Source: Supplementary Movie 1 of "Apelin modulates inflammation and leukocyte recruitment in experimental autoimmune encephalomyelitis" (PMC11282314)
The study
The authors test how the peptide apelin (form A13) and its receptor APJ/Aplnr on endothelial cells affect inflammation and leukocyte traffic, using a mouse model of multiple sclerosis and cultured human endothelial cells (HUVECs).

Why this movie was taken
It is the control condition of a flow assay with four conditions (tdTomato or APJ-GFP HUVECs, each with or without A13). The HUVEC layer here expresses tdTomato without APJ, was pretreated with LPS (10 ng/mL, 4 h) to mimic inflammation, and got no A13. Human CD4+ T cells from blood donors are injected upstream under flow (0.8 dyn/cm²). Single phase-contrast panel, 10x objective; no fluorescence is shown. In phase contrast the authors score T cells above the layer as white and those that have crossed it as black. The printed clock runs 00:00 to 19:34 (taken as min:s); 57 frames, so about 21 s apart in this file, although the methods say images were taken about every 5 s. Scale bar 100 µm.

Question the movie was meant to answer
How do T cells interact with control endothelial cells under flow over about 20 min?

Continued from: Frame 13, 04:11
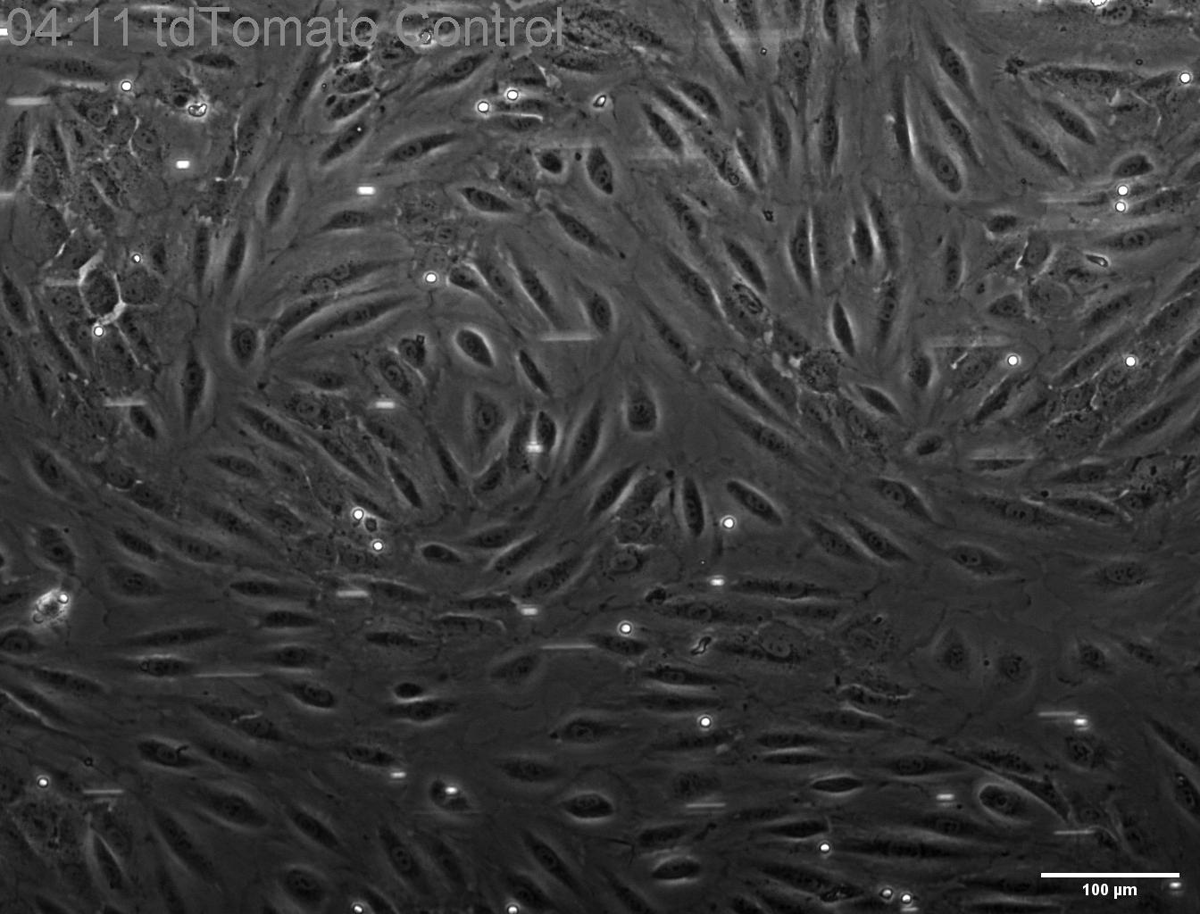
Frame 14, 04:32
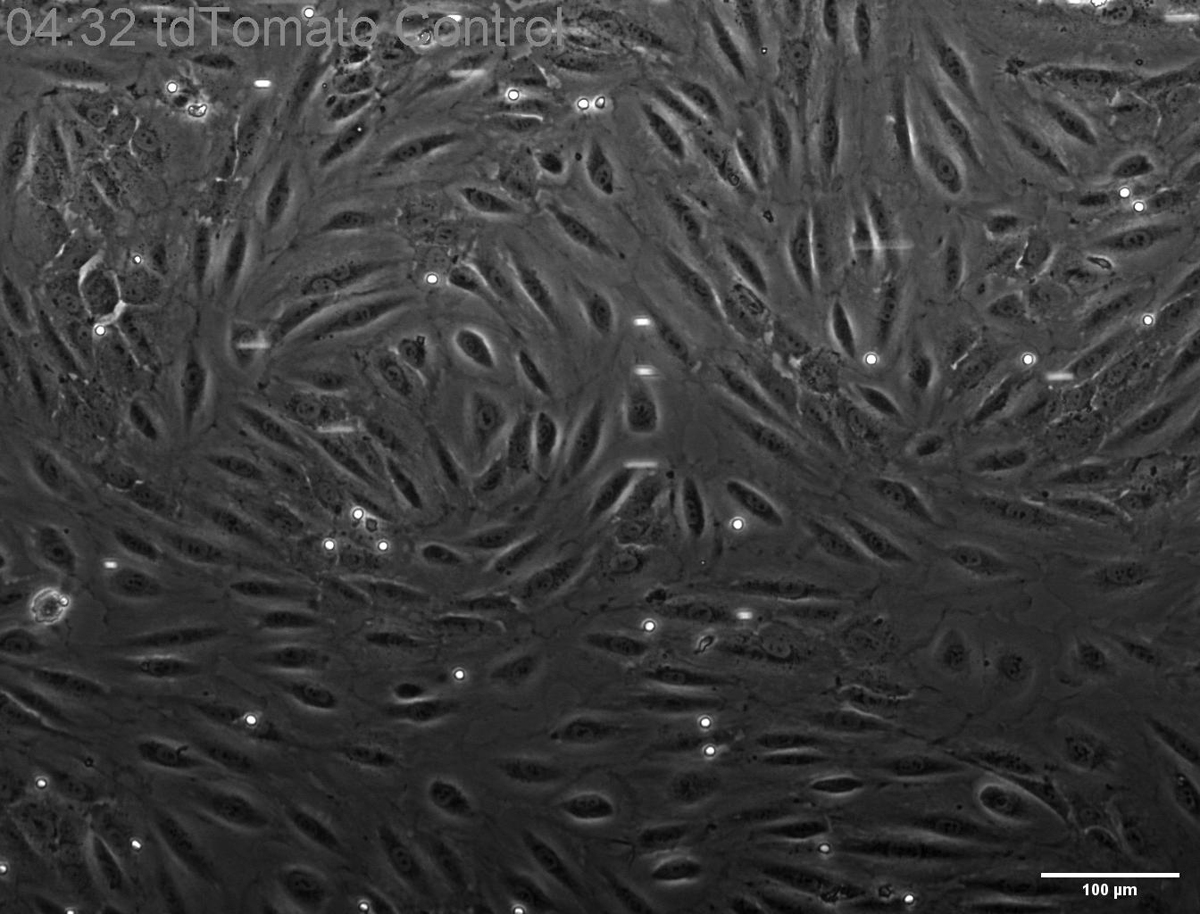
The inflamed endothelium now holds T cells in two states side by side: firmly arrested, and still creeping downstream. About nine round cells stay within roughly 2 µm, while crisp cells rise from about twenty-three to about twenty-eight, so capture still exceeds loss. Likely matches for several other round cells shift about 6 to 33 µm, all rightward. At 0.3 to 1.6 µm/s, the faster ones outpace typical T cell crawling, so slow rolling on selectin or VLA-4–VCAM-1 bonds is more likely, unless newcomers replaced them. In the close pair at the right, one cell holds while its neighbour slides about 13 µm, so adhesion differs under nearly the same flow.

The lower-centre T cell changes from a thin curve to a broader, outlined oval without leaving, suggesting active actin remodelling rather than crossing. The top-centre cell stays polarised, now with a round T cell beside it. The dark cell is unchanged. The blebbing cell has rounded up again, with small knobs.

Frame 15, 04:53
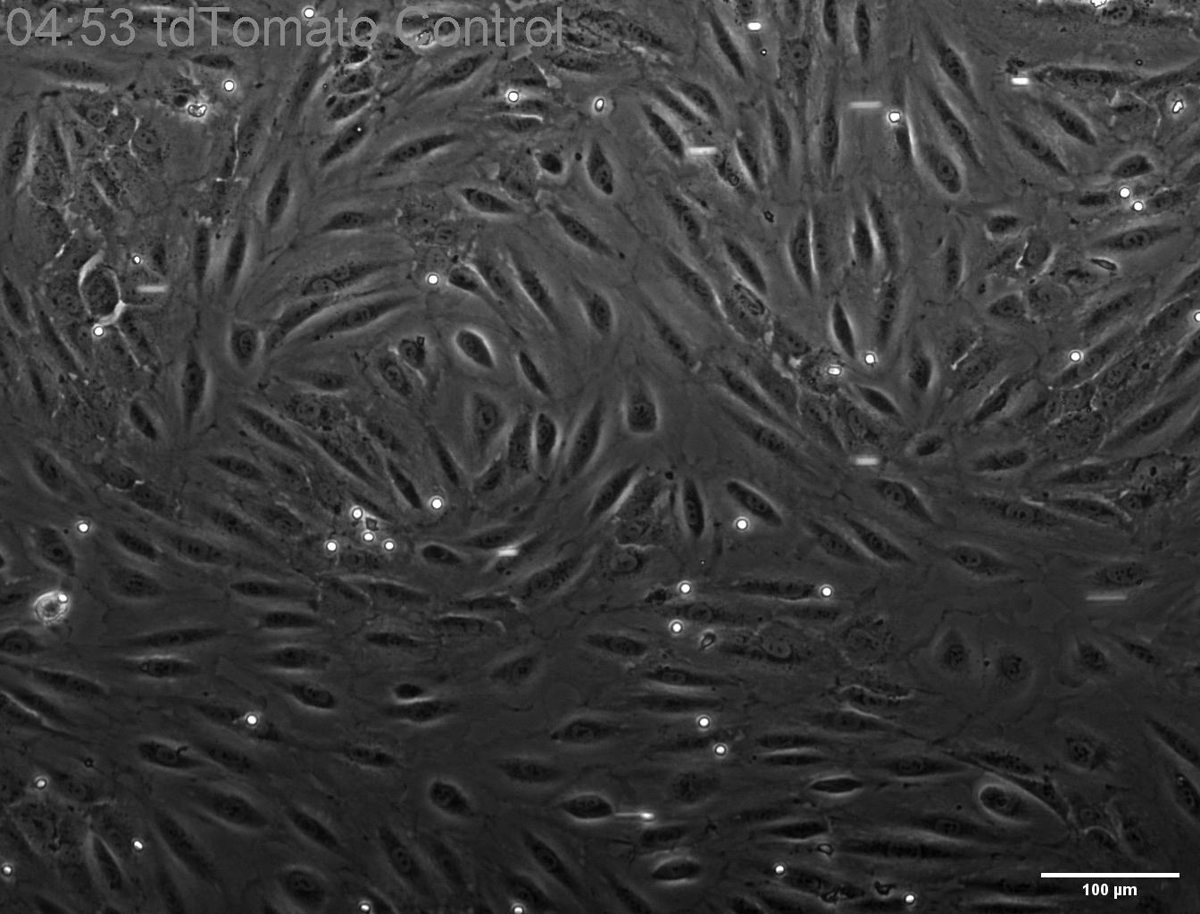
The inflamed endothelium is shifting from sampling T cells towards retaining them. About seventeen round T cells hold within roughly 3 µm, up from about nine last interval, and crisp cells rise from about twenty-eight to about thirty-two. Integrin arrest probably explains this growing stable pool.

Rolling continues beside it: likely matches advance about 8 to 42 µm rightward, up to 2 µm/s, and the round cell beside the top-centre spreader has gone. One T cell near the lower centre shows a faint tail ending in a bright spot downstream. If flow is rightward, that cell braked sharply within one exposure, as abrupt tethering would produce.

Left of centre, another round T cell joins those around the dark cell, which has not moved but is now more angular, as a spreading cell would be. This could be a locally adhesive patch, or arrested T cells helping catch others, but chance is not excluded.

The spreading T cells remain at their sites, with no clear crawling or crossing. The endothelium opens no new gaps. The blebbing cell is more compact, and the small bright body on its shoulder, probably an arrested T cell, stays attached while the outline beneath it keeps changing.

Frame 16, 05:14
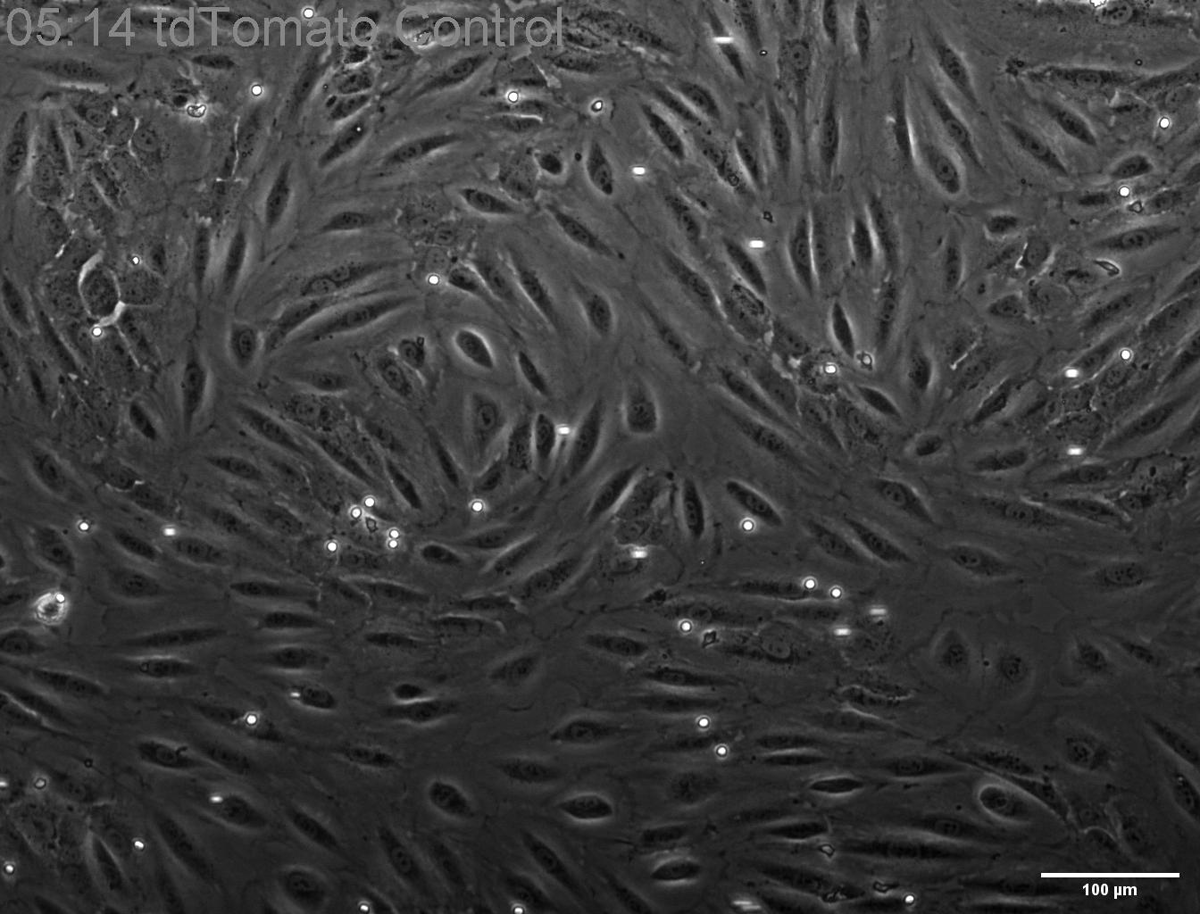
The inflamed endothelium is now moving more of its captured T cells from simple arrest into probable spreading. Three T cells that were round and white at 04:53, one right of the upper centre, one near the lower left edge and the lower member of the close pair at the right, keep their places but become dim outlines within 21 s. Such rapid loss of refractility fits actin-driven flattening after integrin engagement. Crossing would also dim them, but none shows passage beneath the layer.

About twenty round T cells hold within roughly 3 µm, while the crisp total levels off near thirty. This need not mean weaker capture, because spreading removes cells from that count and others have left. In the pair at the right, one T cell stays round while its neighbour flattens, so two cells on nearly the same endothelium are at different stages.

Likely rollers advance about 6 to 36 µm rightward. In the left-of-centre cluster, one apparently slides about 18 µm and stops against its downstream neighbour, which supports arrested T cells obstructing or catching others, though one encounter cannot exclude chance. The endothelium stays closed.

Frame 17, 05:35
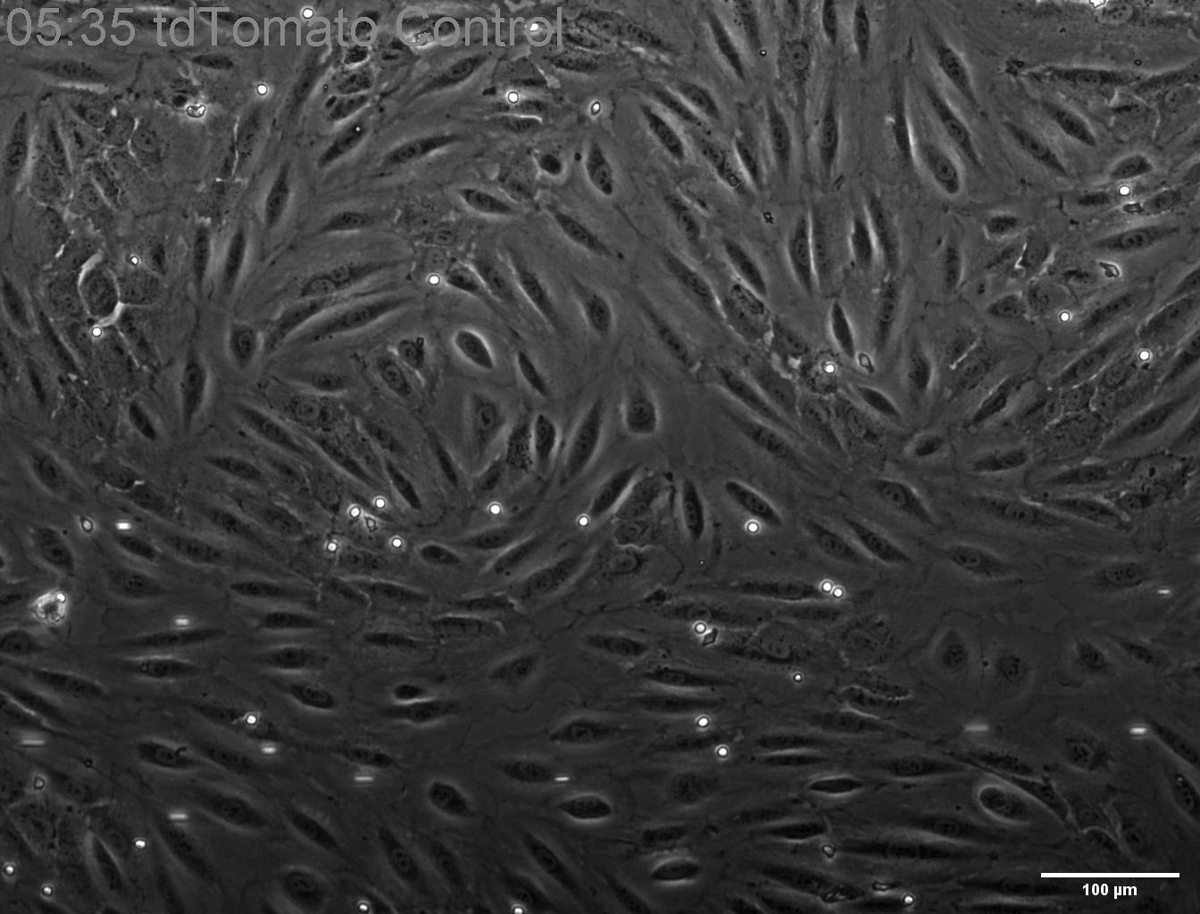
The inflamed endothelium is keeping its T cell pool while some cells still creep between holding sites. About twenty round T cells stay within roughly 3 µm, and the crisp total is slightly up, near thirty-two. Likely rollers advance only about 8 to 13 µm rightward, or 0.4 to 0.6 µm/s, so adhesion may be braking them more strongly, though faster cells may simply go unmatched.

In the lower right-centre, one T cell apparently slides about 13 µm and now touches an arrested neighbour, while another stops against the spread lower-centre cell. These encounters strengthen the idea that adherent T cells obstruct or catch others. Such catches can be brief, since one of two touching cells in the left-of-centre cluster has gone.

The original dark cell in that cluster has regained a bright interior without moving, which weakens it as a crossing candidate: it was probably flattened on top of the layer. A T cell near the left edge keeps its place but changes from round and white to a dim outline, and the upper-right spreader lengthens. Both fit actin-driven flattening and polarisation; neither shows crossing, and the endothelium stays closed.

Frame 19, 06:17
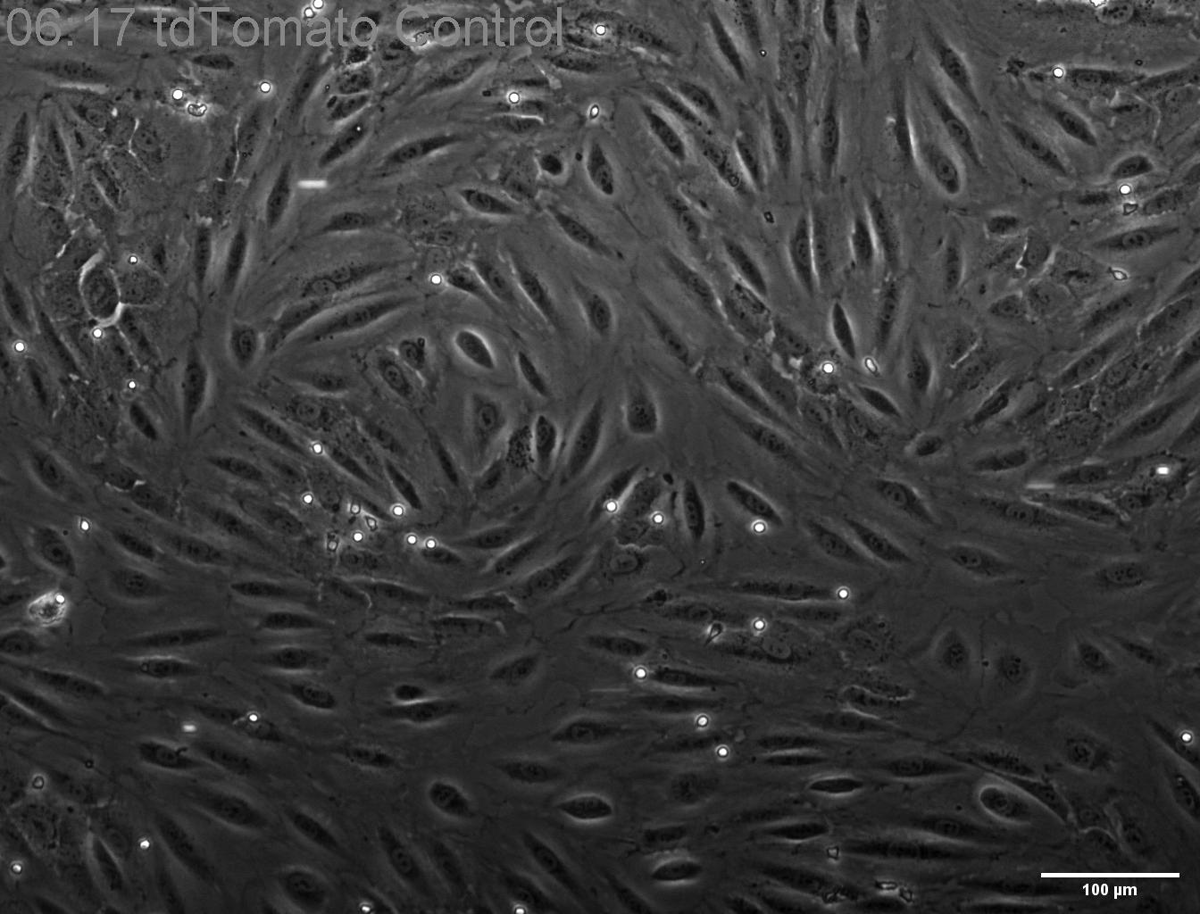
The inflamed endothelium is now carrying more captured T cells from arrest into spreading. In the left-of-centre cluster, two round cells beside the original dark cell become dim outlines over about 42 s while staying put, as does one near the bottom edge. Gradual flattening at the arrest site fits actin remodelling after integrin engagement; none shows passage beneath the layer.

The older upper-right and lower-centre spreaders shift roughly 5 to 8 µm rightward while changing outline. At about 0.1 to 0.2 µm/s, this may be the start of crawling, though reshaping could mimic it.

Arrest beside another T cell remains reversible: the round cell touching the lower-centre spreader leaves, its likely match advancing about 28 then 15 µm. Within the cluster, two others creep about 10 to 12 µm, slowing as adhesion strengthens would predict. Crisp cells stay near thirty-four, so arrivals roughly offset release and spreading.

One endothelial cell near the centre is filling with distinct dark granules that its neighbours lack, probably vacuoles or condensed organelles of a stressed cell. No T cell touches it, so direct contact is not needed to start this.

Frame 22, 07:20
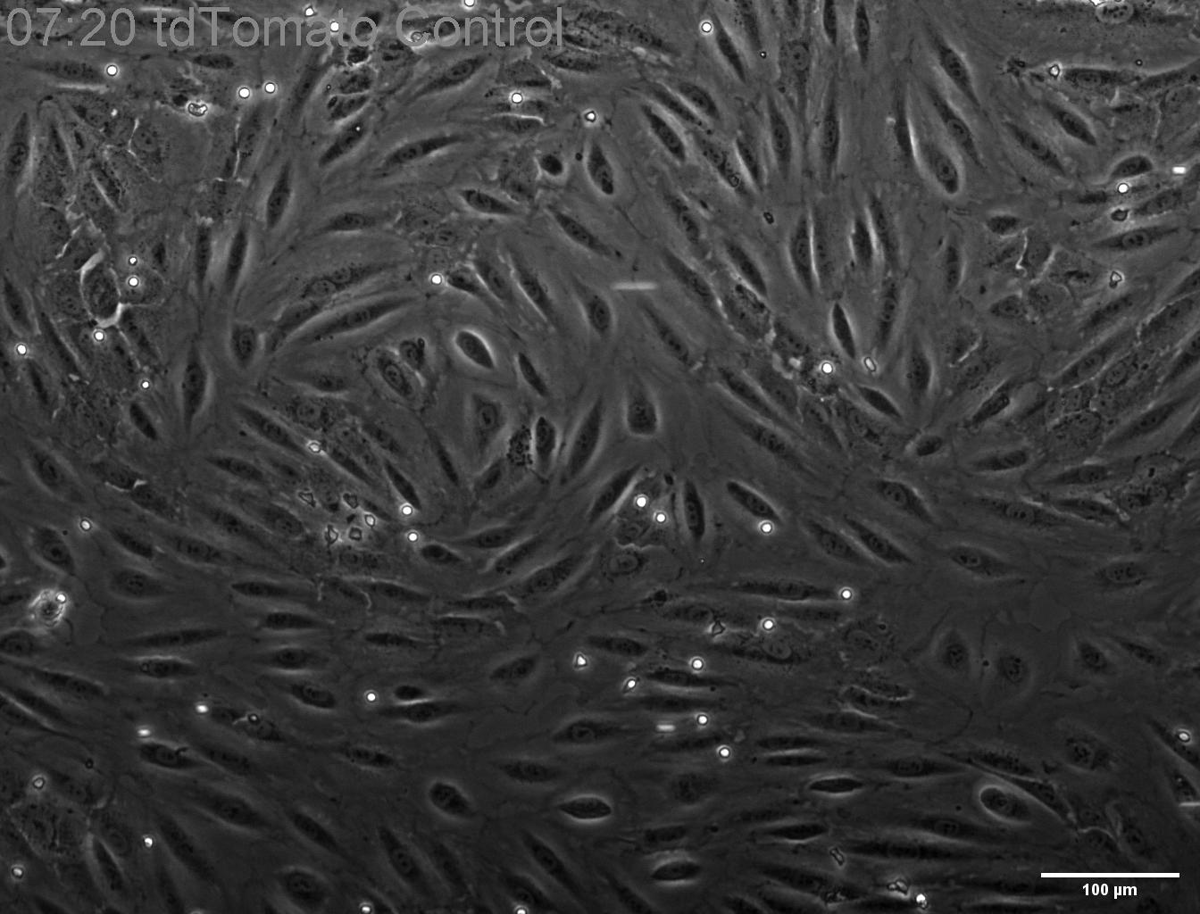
The inflamed endothelium is converting more arrested T cells into spread ones. In the left-of-centre cluster, two round cells become dim outlines at their sites within the first 21 s, and by 06:59 others just above the cluster, at the upper right and at the lower left have begun dimming too. Repeated flattening where cells stopped fits integrin-triggered actin remodelling. Crisp cells slip to about thirty, probably because spreading removes them from the count, since new ones still arrive.

A spread T cell at the upper right shifts roughly 8 µm mostly leftward, against the inferred flow. Passive drag would not do that, so this is the best sign yet of active crawling, though reshaping may contribute. T cells elsewhere are known to crawl upstream using LFA-1 on ICAM-1.

Arrest can also loosen: a round cell near the lower-centre spreader probably advances about 5, 11, then 24 µm, as if bonds were failing, although a newcomer beside it makes its identity less certain. No crossing is demonstrable, and the endothelium stays closed.

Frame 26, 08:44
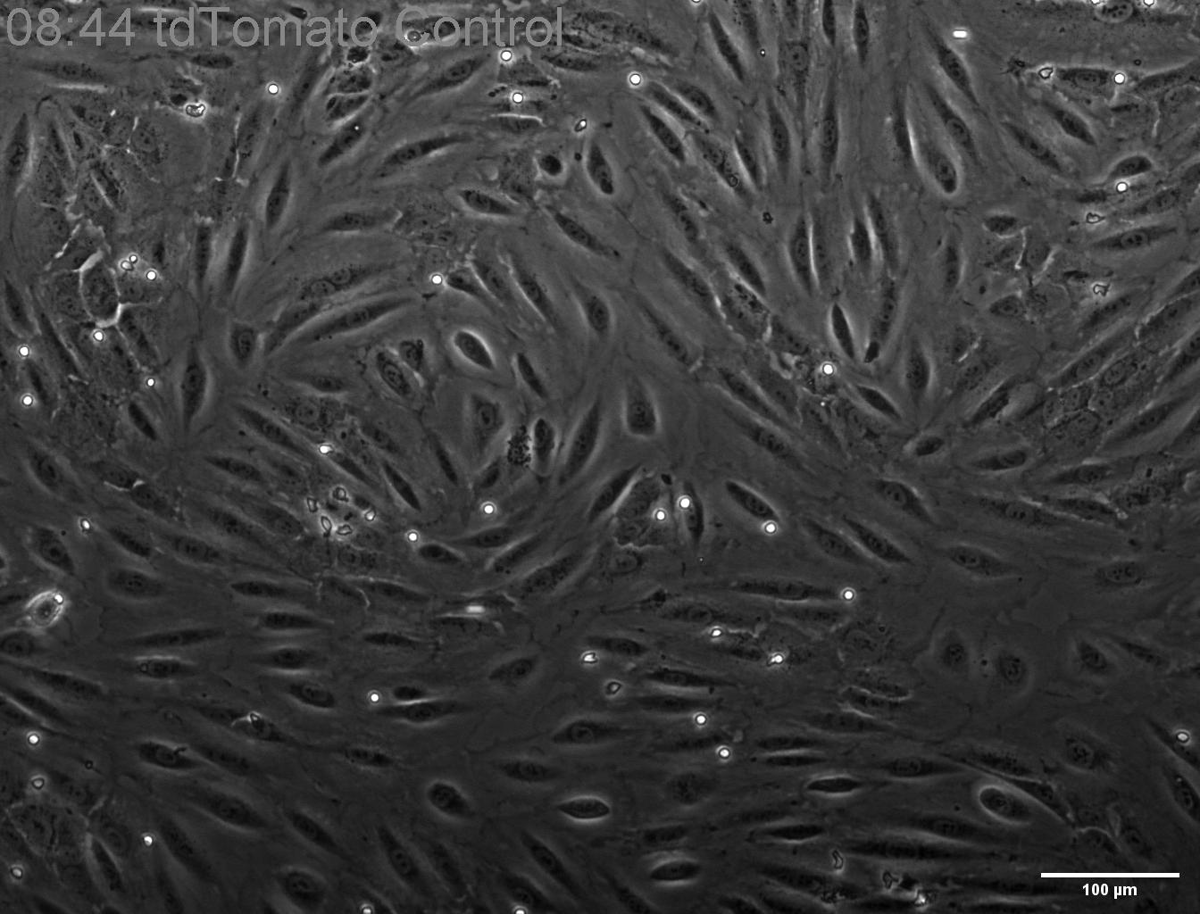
The first T cells now very probably pass beneath the endothelium. At the upper right-centre, the T cell that had spread there is white at 07:41, part white and part black at 08:02 and 08:23, and a compact dark body at an endothelial cell's tip by 08:44. Near the bottom edge, one of two touching T cells turns black over the same minute. Loss of phase brightness is also how crossing was scored for T cells on other HUVEC layers (PMC6527389), and the half-white stage looks like a cell partly through. Depth itself is not imaged.

Round cells meanwhile slide downstream while spread cells crawl upstream. Several irregular T cells shift leftward: about 20 and 14 µm for two at the upper right, and 12 µm for one in the lower centre. At 0.1 to 0.25 µm/s this is probably actin-driven crawling, as LFA-1 and ICAM-1 support on HUVECs elsewhere (PMC6527389).

One round cell in the lower centre probably slides about 41 then 20 µm downstream, stops, and becomes irregular by 08:44, linking braking, arrest and spreading. Another dim cell regains brightness in place, so dimming alone is not crossing.

